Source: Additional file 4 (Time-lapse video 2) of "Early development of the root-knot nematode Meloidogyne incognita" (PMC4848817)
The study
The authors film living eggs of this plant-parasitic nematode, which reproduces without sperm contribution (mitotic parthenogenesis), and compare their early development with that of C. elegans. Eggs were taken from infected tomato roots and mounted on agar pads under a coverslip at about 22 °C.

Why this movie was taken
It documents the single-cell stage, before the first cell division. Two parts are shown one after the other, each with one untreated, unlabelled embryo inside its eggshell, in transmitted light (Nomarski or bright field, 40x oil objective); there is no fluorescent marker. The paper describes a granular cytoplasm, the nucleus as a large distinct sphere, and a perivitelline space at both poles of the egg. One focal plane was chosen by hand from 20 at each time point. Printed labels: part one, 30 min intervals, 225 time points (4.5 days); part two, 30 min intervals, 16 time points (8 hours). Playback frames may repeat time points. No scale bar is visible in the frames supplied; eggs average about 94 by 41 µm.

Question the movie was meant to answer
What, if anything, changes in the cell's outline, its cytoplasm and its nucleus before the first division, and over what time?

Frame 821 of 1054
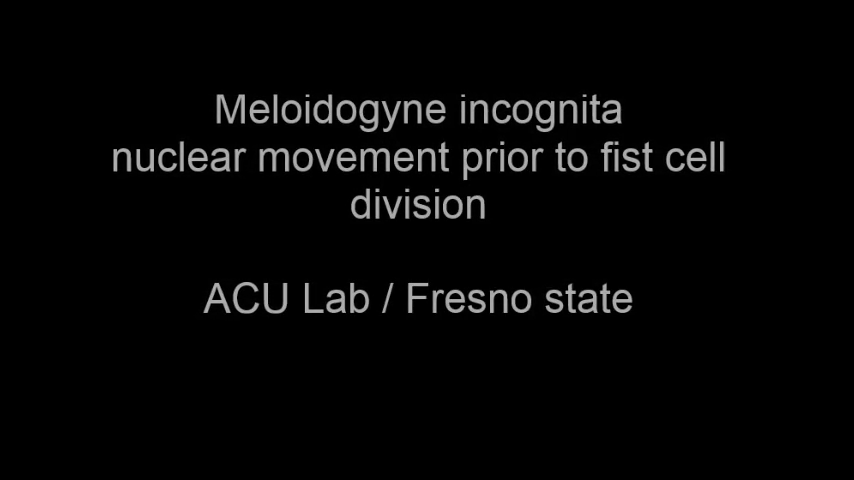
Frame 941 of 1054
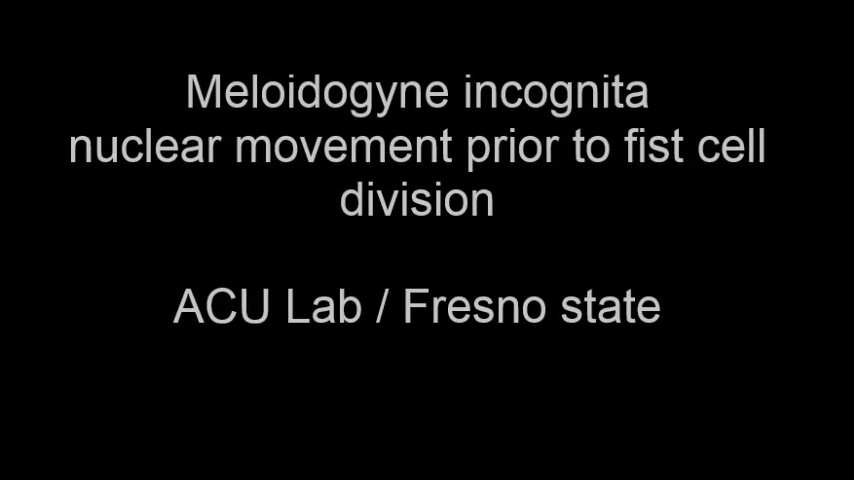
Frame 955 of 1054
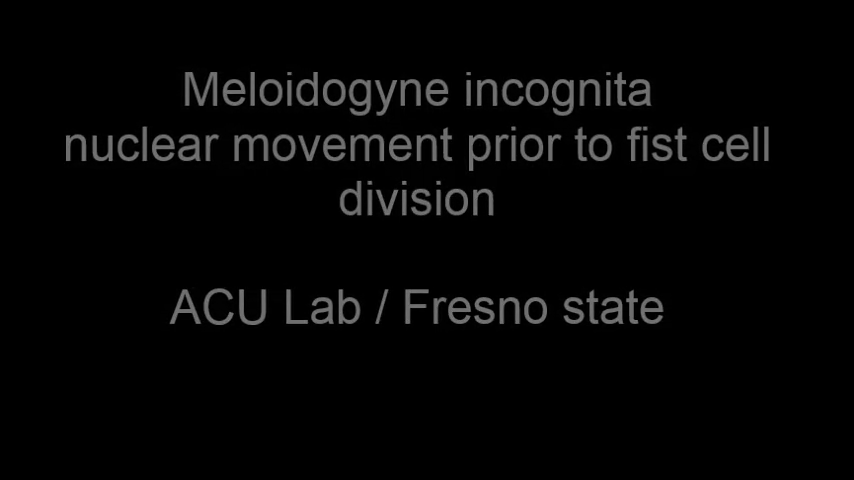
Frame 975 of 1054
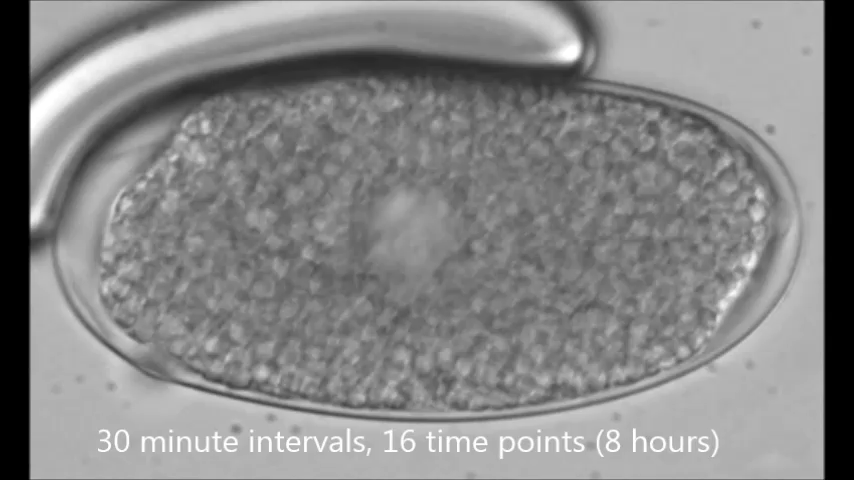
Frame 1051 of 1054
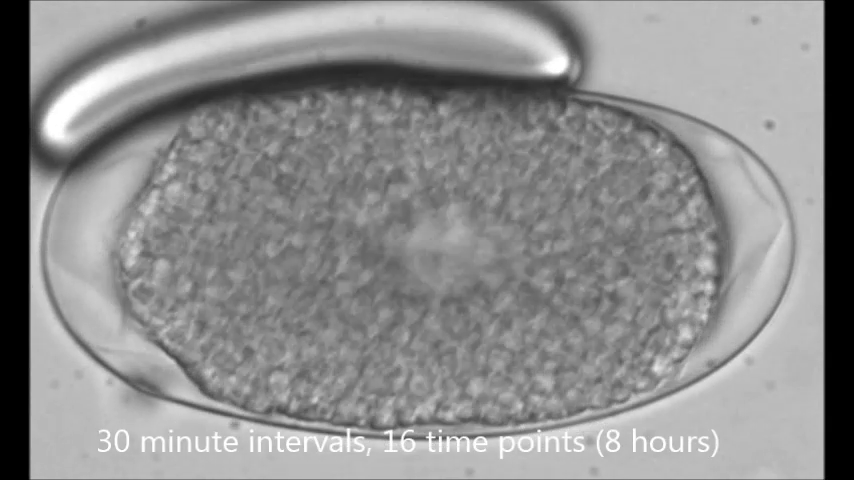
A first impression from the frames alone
The nucleus goes to the far cortex as a crisp sphere and returns as a diffuse, granule-dotted zone. Seen: a soft central pale patch (975), a large sharp granule-free sphere in the upper far quadrant (996), an irregular pale zone with granules inside on the way back (1023), and a smaller compact patch near the centre (1051). My notes time the trip at six to seven hours. Established: mitotically parthenogenetic Meloidogyne are described as having one equational maturation division. Inference: the cortical visit could be that division, with envelope breakdown and re-formation, or an axis-setting visit. The outward and return states differ, so this is more than drift. No polar body or spindle is seen.

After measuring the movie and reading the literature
Egg nucleus visits cell end, returns diffuse
In one root-knot nematode egg filmed before it divides, the nucleus travels toward one end of the cell as a clear round ball, is seen half an hour later as a stretched two-lobed patch near the edge, and drifts back to the middle as a ragged patch mixed with granules; this may be the nucleus dissolving for the egg's last maturation division, but no test of that was possible.

The claim rests on one egg. It could not be tested for chromosomes, spindle, envelope or polar body, because the movie has no label and shows one hand-chosen plane per time. A stricter measurement also weakened it, as given below.

Root-knot nematode eggs develop without sperm, so how the nucleus finishes maturation and what sets the axis are open. Part two follows one uncleaved egg through 16 distinct images at 30 min steps.

The first reader's description holds. The nucleus starts as a soft central patch, becomes a sharp clear sphere and moves toward the end away from the bubble, about 220 pixels in 2.5 h, while debris stays nearly still. The telling image was not on the reader's list: at 2.5 h there is a bilobed body, 186 by 55 pixels, near the end of the cell. From 3 h the zone is ragged, returns to the middle, stretches along the axis and compacts without becoming a large sphere again.

Granularity within the zone, relative to other cytoplasm, was 0.17 to 0.37 in all 5 early images and 0.45 to 0.79 in all 10 images from 3 h. Letting the measuring disk seek the smoothest spot, a large disk still separates the two groups, a medium disk barely does, and a small disk does not. Thus the large clear sphere is gone from the planes shown, but small clear pockets remain and could hold a small nucleus. Edge sharpness did not differ. The second egg's central patch is also granular, so that look is not specific.

What is seen is the change of shape and texture. What is inferred is loss of the nuclear boundary near the cortex. That this is the single maturation division is a further step, at about 40 percent. In its favour, the paper expects one polar body, sees a candidate in fixed eggs, and says the cell retracts from its shell before development; here the cell shortens about 8 percent by eye. An intact nucleus pulled out of shape, or partly out of focus, remains possible; a defocused sphere alone would not look bilobed.

No repeat was available: the other movie starts at cleavage and the second egg starts later. The paper prints these same images as Fig. 4b, nuclear migration, without remarking on the change. The other figures opened do not show another such visit. The nearest outside paper describes division at the cortex and return of one pronucleus in another parthenogenetic nematode. This is at most a new case of a known kind. The unused focal planes or a DNA dye would settle it.

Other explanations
1. Intact or shrunken nucleus deformed and moved by the cytoskeleton (general migration or axis-setting), about 25%. For: the paper's own reading; fixed single-cell eggs show intact nuclei with one-sided microtubules; clear pockets remain on return; round dark-edged lobe at 2.5 h. Against: granules in the larger zone from 3.0 h and no large sphere again in 10 of 10 later images. The axis part is untested because this egg is not followed to cleavage.
2. Focus: the intact nucleus leaves the hand-chosen plane, about 10% as the full explanation. For: one plane picked by hand from 20; the 0 h patch is already soft. Against: a sphere does not project as a 186 x 55 px bilobed body; soft views at 0-0.5 h stay at 0.37 or below with the 25 px disk; global focus has no step. Partial contribution likely.
3. Start of first mitosis, under 5%. For: axis-parallel elongation at 5.5-6 h, and a pale elongated zone that looks like a division figure in a later cell in Fig. S2b. Against: it re-compacts and does not cleave in the record; the Fig. 4 caption says no division occurs.
4. Drift or bubble compression, under 5%: debris nearly still during the outward path.
These are judgements; division and axis-setting could both be true.

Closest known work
PMC4848817 (opened): same movie and frames; reports migration. Left as new: the change of state at the turning point, measured in 1 egg, and the unproven link to maturation.
PMC11258339 (opened, passages), nearest outside paper: in parthenogenetic Rhabditophanes diutinus the prometaphase spindle lies away from the cortex and anaphase occurs at it, a single polar body is made, and the maternal pronucleus then migrates toward the centre; the centrosome position matches the posterior. Same order of cortical visit and return; differs in species, labels and proof of division.
PMC5648466 (opened, passages): Diploscapter coronatus, truncated meiosis, one polar body, one pronucleus.
PMC10456839 (opened, passages): Mesorhabditis belari, one polar body in unreduced eggs, fixed cytology.
PMC5336219 (opened, passages): unpaired chromosomes in oocytes of mitotically parthenogenetic Meloidogyne; nothing on live nuclear movement in passages read.
PMC1635065 (abstract opening only, not opened): C. elegans eggshell, polar-body extrusion and polarization.
Classical Meloidogyne oogenesis papers were not found by search and not read; they may settle the timing.

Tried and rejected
Went against or failed: (a) with a 15 px disk free to move, return images overlap the outward ones (0.23-0.49 against 0.11-0.24), so complete loss of clear nuclear space is not claimed; (b) edge-sharpness profiles did not separate the states (6-9 against 6-11 grey levels where defined), so edge loss is not claimed from them; (c) threshold segmentation picked cortical granules at 3.0, 3.5, 5.0 and 5.5 h, so return positions are hand-placed; (d) automatic cell outlines failed, so cell length is by eye; (e) debris matching is poor at 1.5 h and from 4.5 h; (f) no polar body distinguishable from granules; (g) the same granularity measure on part one's central patch gave 0.49-0.56 at best in early frames and 0.65-0.68 at frames 347-365, so a ragged patch with granules is also how an idle egg's centre can look and is not specific to envelope breakdown. Ten searches found no other paper on this event in Meloidogyne.

